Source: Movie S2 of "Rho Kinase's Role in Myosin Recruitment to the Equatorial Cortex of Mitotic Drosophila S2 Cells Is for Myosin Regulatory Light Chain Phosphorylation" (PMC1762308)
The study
The authors use cultured Drosophila S2 cells to ask what phosphorylation of the myosin II regulatory light chain (RLC), and the kinases upstream of it, do in cell division. They express GFP-tagged RLC versions written with alternative codons, so that double-stranded RNA can remove the cell's own RLC and leave the tagged one.

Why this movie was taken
It is the non-phosphorylatable case in a set that also includes wild-type and phospho-mimic RLC. The cell expresses RLC-A20A21-GFP, in which both phosphorylation sites (threonine 20 and serine 21) are changed to alanine, and was treated with dsRNA for 5 days to deplete endogenous RLC. Green is RLC-A20A21-GFP, reporting where the tagged light chain is; red is mRFP-alpha-tubulin, reporting microtubules; overlap looks yellow. Single panel, live epifluorescence, 100x objective, filmed from metaphase onward. One image every 20 s, 90 frames (about 30 min), played at 10 frames/s. No clock or scale bar is visible in the frames supplied.

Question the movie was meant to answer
Where is this form of RLC during mitosis, does its distribution change, and what does the cell's shape do?

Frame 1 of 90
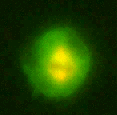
This S2 cell is in metaphase, its spindle built and its cortex not yet furrowing. mRFP-tubulin marks two dense half-spindles facing each other across a dimmer band, where the unlabelled chromosomes presumably sit on the plate.

The force generator under test is myosin II: heavy chains that pull on actin, each carrying an essential and a regulatory light chain. In animal cells generally, phosphorylation of the RLC (in flies mainly at serine 21, with threonine 20 secondary) by kinases such as Rho kinase unfolds the motor, promotes filament assembly and raises its actin-activated ATPase activity. Rho signalling normally concentrates this active myosin at the equatorial cortex after anaphase onset, guided by spindle microtubules, and the ring then constricts. Here neither site can be phosphorylated and endogenous RLC has been depleted, so the cell tests whether myosin can still reach the cortex and shape it.

At present RLC-A20A21-GFP fills the cytoplasm, with no distinct cortical rim or equatorial band, as expected if most of the myosin is unassembled. It is brightest over the two half-spindles and dips at the plate, a pattern that cell thickness alone would not give. Unassembled protein probably fills the spindle region, from which mitochondria are largely excluded in S2 cells [PMC6003134], while the chromosomes displace it. The cell margin is uneven, with a fainter lobe on one flank and a dim, RLC- and tubulin-poor sector on the other. Weak cortical tension is possible, though one frame cannot establish that.

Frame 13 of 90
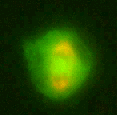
The cell has entered anaphase. Its spindle held metaphase form for about two minutes, then the dark plate between the half-spindles filled in and the mRFP-tubulin masses moved apart within roughly another two, nearly doubling their separation. Cohesin cleavage would let chromatids shorten their kinetochore fibres while the poles slide apart; two dim bands just inside the poles may be the departing chromosomes.

RLC-A20A21-GFP now dominates the space between the separating masses. Part of this is tubulin leaving, but the RLC signal itself also rises there, perhaps as cytoplasm fills the space vacated by the chromosomes, or as myosin gathers on the midzone or on equatorial cortex above or below the focal plane. It has not formed a band at the lateral equatorial cortex, and no furrow has started.

The cell has barely lengthened despite its longer spindle. The flank lobe keeps reshaping and shifts toward one pole, so this margin remains mobile; weak cortical tension is possible but unproven.

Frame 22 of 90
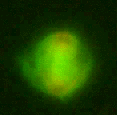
The cell is in late anaphase: its spindle has stretched until the poles reach the cortex, but the cortex has not responded with a furrow. The mRFP-tubulin masses move apart by nearly another half in about 80 s, probably through pole-to-pole sliding of midzone microtubules, then hold against the cell ends for more than a minute. During that hold the pole masses dim and tubulin becomes brightest in two bands just inside the probable chromosome masses, flanking a dimmer equator, as expected if kinetochore fibres disassemble while central-spindle bundles form. At the pole far from the lobe's earlier position, microtubules also spread along one flank.

The cell itself does not lengthen. Dividing animal cells usually elongate as equatorial myosin squeezes and polar cortex relaxes, so this fits weak equatorial contraction. In the companion wild-type RLC cell a cortical band appears about a minute after anaphase onset and the furrow has closed by about four, an age this cell has now reached.

RLC-A20A21-GFP extends as a broad column between the poles rather than tightening into an equatorial band, which weakens the idea of focused recruitment and favours cytoplasm filling the vacated space. The flank lobe slides back to the equator and a cleft deepens behind it; with no matching ingression opposite, this looks like local cortical remodelling, not cleavage.

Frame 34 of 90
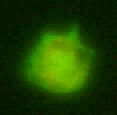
The cell is past the time when a furrow would be expected, and its anaphase spindle is dissolving instead of being divided. It is more than eight minutes beyond anaphase onset; most S2 cells in one study had begun to furrow within about ten [PMC6398982], and the companion wild-type RLC cell had closed its furrow by about four. Over these four minutes the two inner mRFP-tubulin bands converge and blur together and tubulin fills the formerly dim equator, so the bipolar central spindle is being lost. The whole tubulin array shortens by about an eighth as the cell also shortens slightly. The mass at the pole away from the new horns disperses, and microtubules fan obliquely along the neighbouring flank toward the equator. With no ring to part them, the poles may be drifting back as spindle microtubules reorganise, though a tilt out of focus could also shorten the array.

RLC-A20A21-GFP still forms no equatorial band. Its central column dims and broadens into a diffuse fill while the cell's average RLC signal hardly falls, so this is mainly redistribution, supporting unassembled cytoplasmic protein over focused recruitment.

The cortex remains active: the flank lobe merges back and its cleft closes, confirming that it was not cleavage. Short-lived spikes appear near one pole, then two horns rise at the other, probably actin-driven ruffles that need no RLC phosphorylation.

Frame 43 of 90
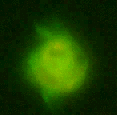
The cell appears to be leaving mitosis without dividing: the spindle gives way to interphase-like microtubules while the cortex makes protrusions but no furrow. Over three minutes mRFP-tubulin gathers into a compact focus at the pole that bore the horns, probably a centrosome, just outside a persistent dim oval. A second, vaguer dim zone lies toward the opposite pole. Both tubulin and RLC are reduced there, so these are probably the separated chromosome masses reforming nuclei, though neither is labelled. The focus and its oval move inward together, extending the earlier retreat of the poles and fitting the absence of a barrier between them.

RLC-A20A21-GFP remains diffuse, with no equatorial band. The taller horn lengthens for about a minute, then retracts; a pointed protrusion later grows from the opposite pole as another projects near the first. Cortical actin is therefore probably still dynamic, while the modest narrowing near the focus is polar reshaping, not equatorial ingression.

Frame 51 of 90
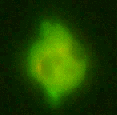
The cell now appears to hold two re-forming nuclei in one undivided cytoplasm, and they are coming together. The oval that lay under the tubulin focus moves to the cell centre. The vaguer dim zone becomes a clear oval against one flank, and over about 2.7 minutes their spacing falls by more than half. Both exclude tubulin and RLC, supporting the nuclear identification. A tubulin focus sharpens on the flank side of the second oval over the last minute, while a weaker one stays poleward of the first, probably their two centrosomes. Microtubule pulling or cytoplasmic flow could draw the nuclei together, though cell tilt could exaggerate this. A completed furrow would have kept them apart.

RLC-A20A21-GFP still forms no equatorial band; slight brightening at the base of the opposite pole's protrusion may only be thickness. The paired projections merge into a broad, cytoplasm-filled lobe and the opposite spike becomes blunter. A late notch beside the lobe has no matching ingression, so it looks like cortical reshaping rather than cleavage.

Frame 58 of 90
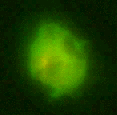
The two probable nuclei have come together in the undivided cytoplasm. In about the first minute and a half their RLC- and tubulin-poor ovals merge into one notched dim area, which then becomes a single blurred zone near the cell centre. They are probably touching or overlapping in projection; without a chromatin or envelope label, fusion cannot be claimed.

The tubulin streak along the flank side of the nucleus shortens into a rounder focus and moves inward, while the weaker focus beyond the other nucleus fades. A centrosome travelling with its nucleus on microtubules would fit, though the fading could be defocus.

RLC-A20A21-GFP remains diffuse, with no equatorial band. The polar spike shrinks to a stub and the opposite lobe broadens. A thin, tubulin-poor flap tipped with a small spike rises across the notch beside that lobe, leaving a dim pocket. This is probably an actin-driven ruffle, and it supports reading the notch as local cortical reshaping rather than a furrow.

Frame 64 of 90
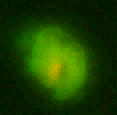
The undivided cell is gathering its microtubules around one central organiser beside the paired nuclei. Over two minutes the mRFP-tubulin focus grows brighter and longer and moves inward by about a quarter of the cell's width. The RLC- and tubulin-poor nuclear zone shifts the same way by nearly as much but narrows to a strip along the focus, so the two travel together and the focus probably now lies partly over the nuclei. A centrosome regrowing microtubules, or two centrosomes coming together, could explain the brightening, as could movement into focus. Two separate nuclei can no longer be resolved.

The cortex keeps remodelling without cleaving. Within about a minute the flap merges and that flank becomes smooth, confirming that the notch was not a furrow. The dim pocket does not vanish: it persists just under the margin and slides toward the broad lobe, turning about the cell in the same sense as the focus, so some of this motion may be flow or turning of the cell's contents. It stays separate from the nuclear strip. A small point on the opposite flank sharpens and then blunts, and in the last 40 s a thin, tubulin-poor sheet spreads beside the broad polar lobe, probably another actin-driven ruffle. RLC-A20A21-GFP enters it only faintly, as expected for thin cytoplasm, and still shows no equatorial band.

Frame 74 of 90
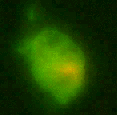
The undivided cell keeps moving its single microtubule organiser and continues to ruffle, with no sign of late cleavage. Over about 3.3 minutes the mRFP-tubulin focus crosses the probable nuclear zone and travels roughly a quarter of the cell's width to the opposite flank, so its central position was transient. The dim strip is hidden as the focus passes over it and a vaguer dim area then emerges toward the pointed pole, probably the same nuclear zone displaced. Meanwhile the dim pocket under the margin slides on to the broad-lobed pole and rounds into a clearer oval. It remained visible beside the nuclear strip throughout, so it need not be a nucleus that has split from it. Focus and pocket turn in the same sense, by different amounts, so flow or turning of the cell's contents may carry both; motors pulling the centrosome along microtubules are the alternative.

The thin polar sheet brightens at its edges in the first minute and then sweeps over the pole as a faint veil. A slender, tubulin-poor projection extends from that flank and swings toward the pole, where a faint dot beyond the cell may be its tip, while the opposite pole grows a spike that shortens into a cone. These are probably actin-driven. RLC-A20A21-GFP enters them but forms no equatorial band, so cortical motility persists without division.

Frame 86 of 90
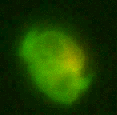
The cell remains undivided, with two RLC- and tubulin-poor ovals toward opposite poles and its main microtubule array between them along one flank. The oval near the pointed pole becomes steadily clearer over about four minutes and continues the earlier nuclear zone, so it probably holds one or both nuclei. The oval near the broad lobe is sharpest in the first minute or so, then widens and softens; it continues the dim pocket that slid along the margin, so it may be a thin or organelle-filled region instead of a second nucleus. The pair looks binucleate, but without a chromatin label neither that nor nuclear separation can be read from it. The mRFP-tubulin focus loses its compact peak and spreads along the flank, curving toward the broad-lobed pole, as expected if interphase microtubules extend through the cell. Total tubulin signal stays nearly constant, so this is redistribution or defocus more than bleaching.

The slender projection re-extends in the first 40 s, then shortens through a knob-tipped spike into a bent rod and folds into a rounded lobe. At the other pole, a sideways spike is absorbed and a blunt protrusion then appears on the adjacent flank. RLC-A20A21-GFP fills both, probably as cytoplasm, yet no RLC band or paired furrow forms between the ovals, so actin-driven ruffling continues without cleavage.

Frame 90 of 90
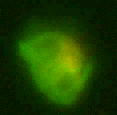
The cell ends the movie undivided, its cortex still active. Over the last 80 s both RLC- and tubulin-poor ovals persist near opposite poles, and the mRFP-tubulin array stays along the flank between them. The cell is probably binucleate because two re-forming nuclei came together in undivided cytoplasm earlier, but these two ovals do not prove it: one continues that nuclear zone and the other a marginal dim pocket. The blunt protrusion near one oval narrows into a slender, tubulin-poor projection within about a minute, then swings back against the flank in the final 20 s. The rounded lobe at the other end sharpens into a point. Actin assembly and retraction probably drive both.

RLC-A20A21-GFP enters these protrusions but never forms a detectable equatorial band from metaphase onward, and no paired furrow appears. The simplest reading is that myosin carrying this RLC cannot assemble or be retained at the equator, so the chromosomes probably separate but the cytoplasm does not. The same epifluorescence imaging shows a bright equatorial band in the companion wild-type and phospho-mimic RLC cells, so a band of that strength would have been seen here; a weak cortical pool could still be hidden. That contrast supports the lost phosphorylation sites as the cause, though it rests on one cell of each kind.

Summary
Myosin II normally assembles filaments under the equatorial cortex after anaphase onset, when RLC phosphorylation activates it, and the resulting ring divides the cytoplasm. This cell, carrying RLC that cannot be phosphorylated, ran its chromosome cycle without that step. It began in metaphase, entered anaphase at about 2.5 min, and stretched its spindle until the poles reached the cell ends by about 5.5 min. Tubulin then gathered in two bands flanking the midzone, but no furrow followed. By 11 min those bands had merged and the array had shortened by about an eighth, and by 14 min the spindle had given way to interphase-like microtubules. Two RLC- and tubulin-poor ovals, probably re-forming nuclei, came together by 19 min in undivided cytoplasm. A bright microtubule focus then moved from beside them to the opposite flank by 24 min. By 28 min two ovals lay near opposite poles, but only one continues the nuclear zone; the other continues a dim pocket that slid along the margin. The cell is probably binucleate, mainly on the earlier evidence. Throughout, the cortex extended and withdrew lobes, spikes and sheets, probably driven by actin.

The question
RLC-A20A21-GFP stays diffuse in the cytoplasm from metaphase to the end (frames 1, 34, 51, 74, 90). Its distribution changes only as the cell's contents move: it fills the space between the separating half-spindles (frames 13–22), spreads out again as the spindle dissolves, is reduced in the probable nuclei, and enters protrusions. It forms no detectable equatorial band. The cell does not elongate in anaphase, never makes a paired furrow, and becomes irregular and ruffled. In the companion movies, wild-type RLC bands the equatorial cortex about a minute after anaphase onset, reaching more than twice the central cytoplasm, and its furrow closes by about four minutes; phospho-mimic RLC also forms a band. Wild-type RLC in a cell depleted of Rho kinase stays diffuse and undivided, as here. The movie therefore answers clearly for shape and for the absence of a band of normal strength, and the set points to RLC phosphorylation. Weak cortical recruitment could still be hidden by epifluorescence, and each condition is one cell.

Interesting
1. The central-spindle bands merge and the probable nuclei then converge to less than half their spacing (7–19 min). Without a furrow, nothing may hold them apart, and microtubules could draw them together. I am fairly confident of the movement, less of its cause. Labelling histone and centrosomes in 3D, and depolymerising microtubules after anaphase, would test this.

2. Vigorous protrusion continues without RLC phosphorylation (frames 34–90). Actin assembly may suffice, or low myosin tension may even encourage it. Normal S2 cells also bulge at the poles and equator in telophase [PMC6003134], so protrusion alone is not a mutant effect. I am confident of the protrusions and unsure of the mechanism. An actin label, Arp2/3 or SCAR depletion, and counts in wild-type and phospho-mimic cells would separate these.

3. The microtubule focus and a dim marginal pocket turn about the cell in the same sense (frames 58–74), and the pocket ends as a nucleus-like oval at one pole. The contents may be flowing or turning, or motors may pull the focus separately; the pocket could be thin cytoplasm, an organelle-rich region or, less simply, a nucleus. I am fairly confident of the pocket's path and unsure of its identity. Live histone, centrosome and membrane labels in z-stacks, with dynein depletion, would decide.

